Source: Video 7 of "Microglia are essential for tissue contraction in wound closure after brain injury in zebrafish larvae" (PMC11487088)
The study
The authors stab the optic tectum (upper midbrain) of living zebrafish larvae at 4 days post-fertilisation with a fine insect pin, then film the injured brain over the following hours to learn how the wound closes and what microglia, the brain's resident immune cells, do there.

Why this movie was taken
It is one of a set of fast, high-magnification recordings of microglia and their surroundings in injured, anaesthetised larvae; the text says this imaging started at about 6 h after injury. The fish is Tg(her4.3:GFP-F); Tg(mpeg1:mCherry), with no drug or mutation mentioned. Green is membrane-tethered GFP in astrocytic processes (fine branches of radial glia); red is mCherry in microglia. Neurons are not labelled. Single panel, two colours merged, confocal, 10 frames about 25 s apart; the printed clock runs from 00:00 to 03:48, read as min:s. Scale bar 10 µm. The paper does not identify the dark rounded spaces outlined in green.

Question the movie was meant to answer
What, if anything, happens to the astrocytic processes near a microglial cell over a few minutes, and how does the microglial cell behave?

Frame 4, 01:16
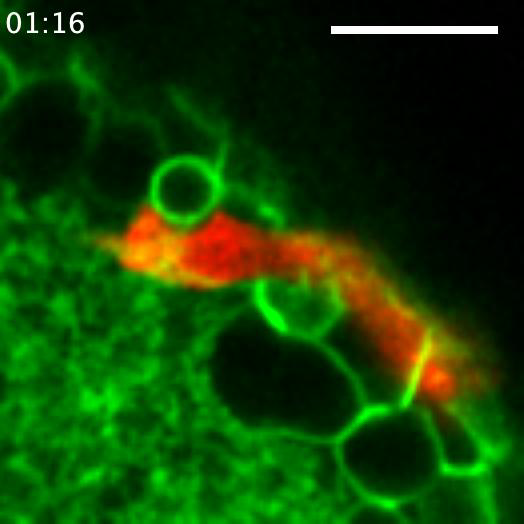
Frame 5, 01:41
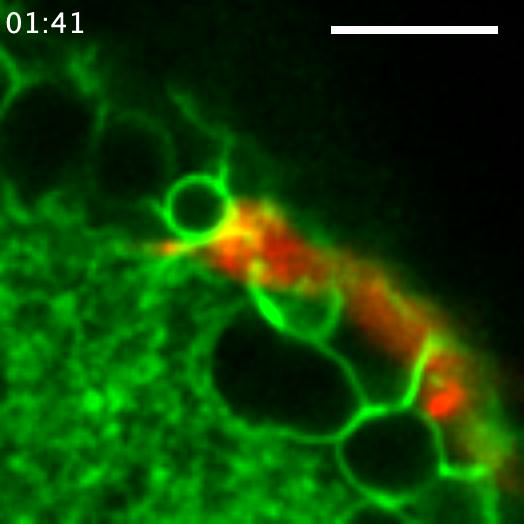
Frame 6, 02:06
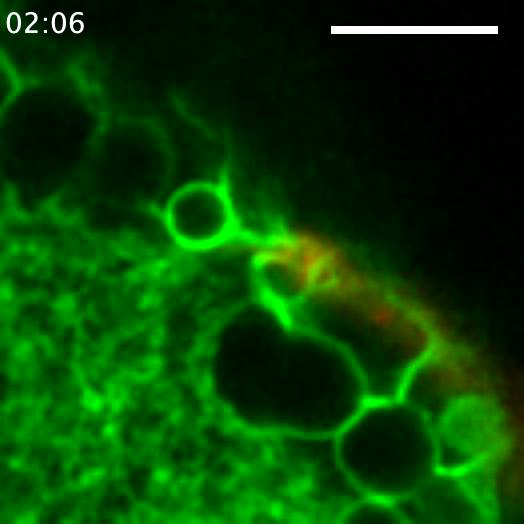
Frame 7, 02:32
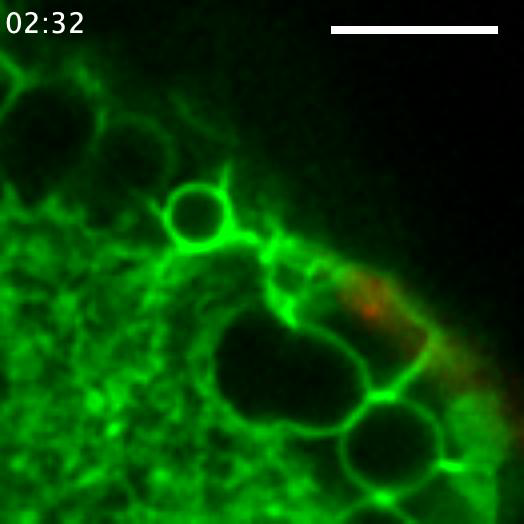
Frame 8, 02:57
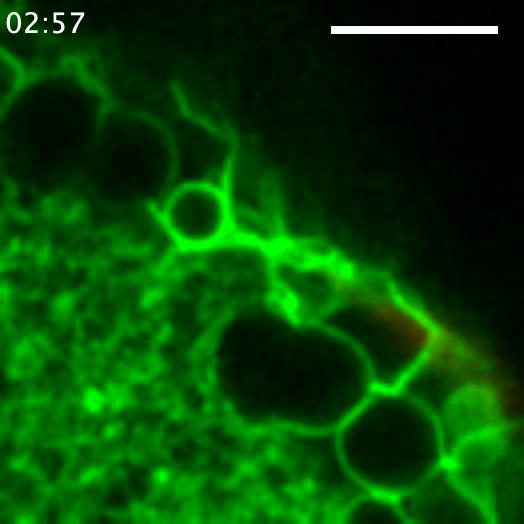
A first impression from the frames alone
Loose astrocytic processes become a linked, compact band along the microglial cell's exit path, and the band outlasts the contact. Seen: loops and a short free strand surround the cell in frames 1-3. The membrane ring shifts with the moving cell between frames 4 and 5. GFP membrane tapers into the retreating rear in frame 5, a GFP strand spans the newly opened gap in frame 6, and ring, strand and pocket wall meet at a bright node in frames 7-8. The link persists with no mCherry nearby, while neuropil and large spaces hardly shift. Inference: the microglial cell may adhere to astrocytic processes and draw them together as it migrates, acting as a mechanical tool that could help bring wound edges together rather than only as a phagocyte. Uncovering of existing membranes and a small depth change are real alternatives, and the ring stops following after frame 6.

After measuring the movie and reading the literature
Glial strands meet behind a departing microglial cell
In one event in one larva, strands of supporting glial cells on either side of a brain immune cell meet in a bright band as that cell leaves, an event the authors already published as "knitting"; whether the cell pulled them together is not shown.

What cannot be tested comes first. There is no view of this site before the microglial cell arrived, no z-stack, no microglia-free control and no force measurement. The cause is therefore open, and everything below is one event in one movie.

The observation holds. A microglial cell lies between green glial loops and a pocket wall, then leaves along the border. The weakest point on the green path between them is 62-87 in frames 1-4, 103 in frame 5 and 154-177 in frames 6-10; an always-joined control gives 89-127. The band beside the ring steps from 41 to 171 between frames 4 and 5 with neuropil constant. It outlasts the mCherry, which is gone from the gap by frame 7. It is local, not along the whole path.

Depth change does not easily explain it. Ten of 24 before/after frame pairs match in depth by neuropil correlation (at least 0.90); all ten differ by at least 126 grey levels. Within either period 21 of 21 pairs differ by 15 or less, even at correlation 0.72. Against this, a faint ring within the red cell in frame 3 becomes sharp in frame 4, and a local tilt is possible.

Whether the cell pulled is unresolved. From frame 4 to 6 the ring moves 1.66 µm at 64° below horizontal, 28° from the direction in which the gap would close and 32-49° from the cell's motion. In the largest single step it is about midway. A GFP taper into the retreating rear favours pulling. Little return afterwards, 0.24 µm, is weak evidence either way, because astrocytic retraction in the paper's cutting experiment became significant only at about 4 min. I put closure into vacated space at 50%, traction at 35% and uncovering at 12%. Helping a wound close is untested here.

Videos 5, 6 and 10 give 0 of 3 clear lasting bands by eye. They are short and small, so this does not show that the event is rare, but no claim beyond this event is justified.

The finding is in print. The source paper calls it "astrocytic knitting", says processes seem "glued" after traction and shows these frames in Fig 5C. Its 54 events in 43 cells are pulling events; I found no count of knitting. Fig 6 and Fig S7 concern cutting and pulling. Reviewers also questioned tension. What is left is measurement and a caution: fast z-stacks begun before contact, and cutting the finished strand, would separate closure from pulling.

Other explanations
(a) Adhesion and traction by the microglial cell (authors' and first reader's reading), about 35%. For: ring shift during contact and a GFP taper into the rear in frame 5; in the paper, pulling in 54 events of 43 cells, recoil of microglia in 6/6 cuts. Against: direction does not single out pulling; almost no return; no pre-contact view; those counts are of pulling, not knitting.
(b) Uncovering or local depth change of membranes already joined, about 12%. For: the plane wobbles (frames 2-3 correlation 0.72); a faint ring lies within the red cell in frame 3 before a sharp ring in frame 4, so the ring at least changes level; the site was covered before frame 5. Against: 10 of 10 depth-matched before/after pairs differ strongly, and 21 of 21 within-period pairs do not. Neuropil correlation cannot exclude a local tilt at the border.
(c) Saturation, bleaching or drift, under 3%. Neuropil is constant; but band pixels clip at 255, so late brightness is a lower bound.

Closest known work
PMC11487088 (opened; source and nearest): same movie, same event, same interpretation. Left as new: only measurements (link strength, same-depth test, ring direction) and the caution that passive closure fits at least as well. PMC11588848 (not opened): citation correction to the same paper. PMC13107746 (opened by keyword): zebrafish meningeal vessel injury; the passages returned showed no pulling or joining. PMC12491826 (not opened; abstract opening): macrophages pull airineme vesicles in zebrafish; pulling, but for signalling, no joining. Liu et al 2016 (not found by search or opened; cited): brain macrophages exert traction on endothelial cells in vessel repair; similar idea, other tissue.

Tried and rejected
Link measurements in checks used a wrong seed and were replaced by a check. µm values in a check were infinite (bar not found), redone in checks. Vacated-area GFP in Videos 5, 6, 10: 127.7 to 131.7, 57.1 to 80.8, 38.9 to 37.7, with p95 nearly flat; not a link test, so the 0 of 3 rests on viewing. Video 6's rise in mean is noted but without a bright band. Landmark shifts and dark-space areas were not used: landmarks change shape and one area leaked into background. Red centroid motion for frames 5-6 is unreliable because most of the cell has left the plane. My earlier use of little recoil as support for passive closure is withdrawn to weak evidence.

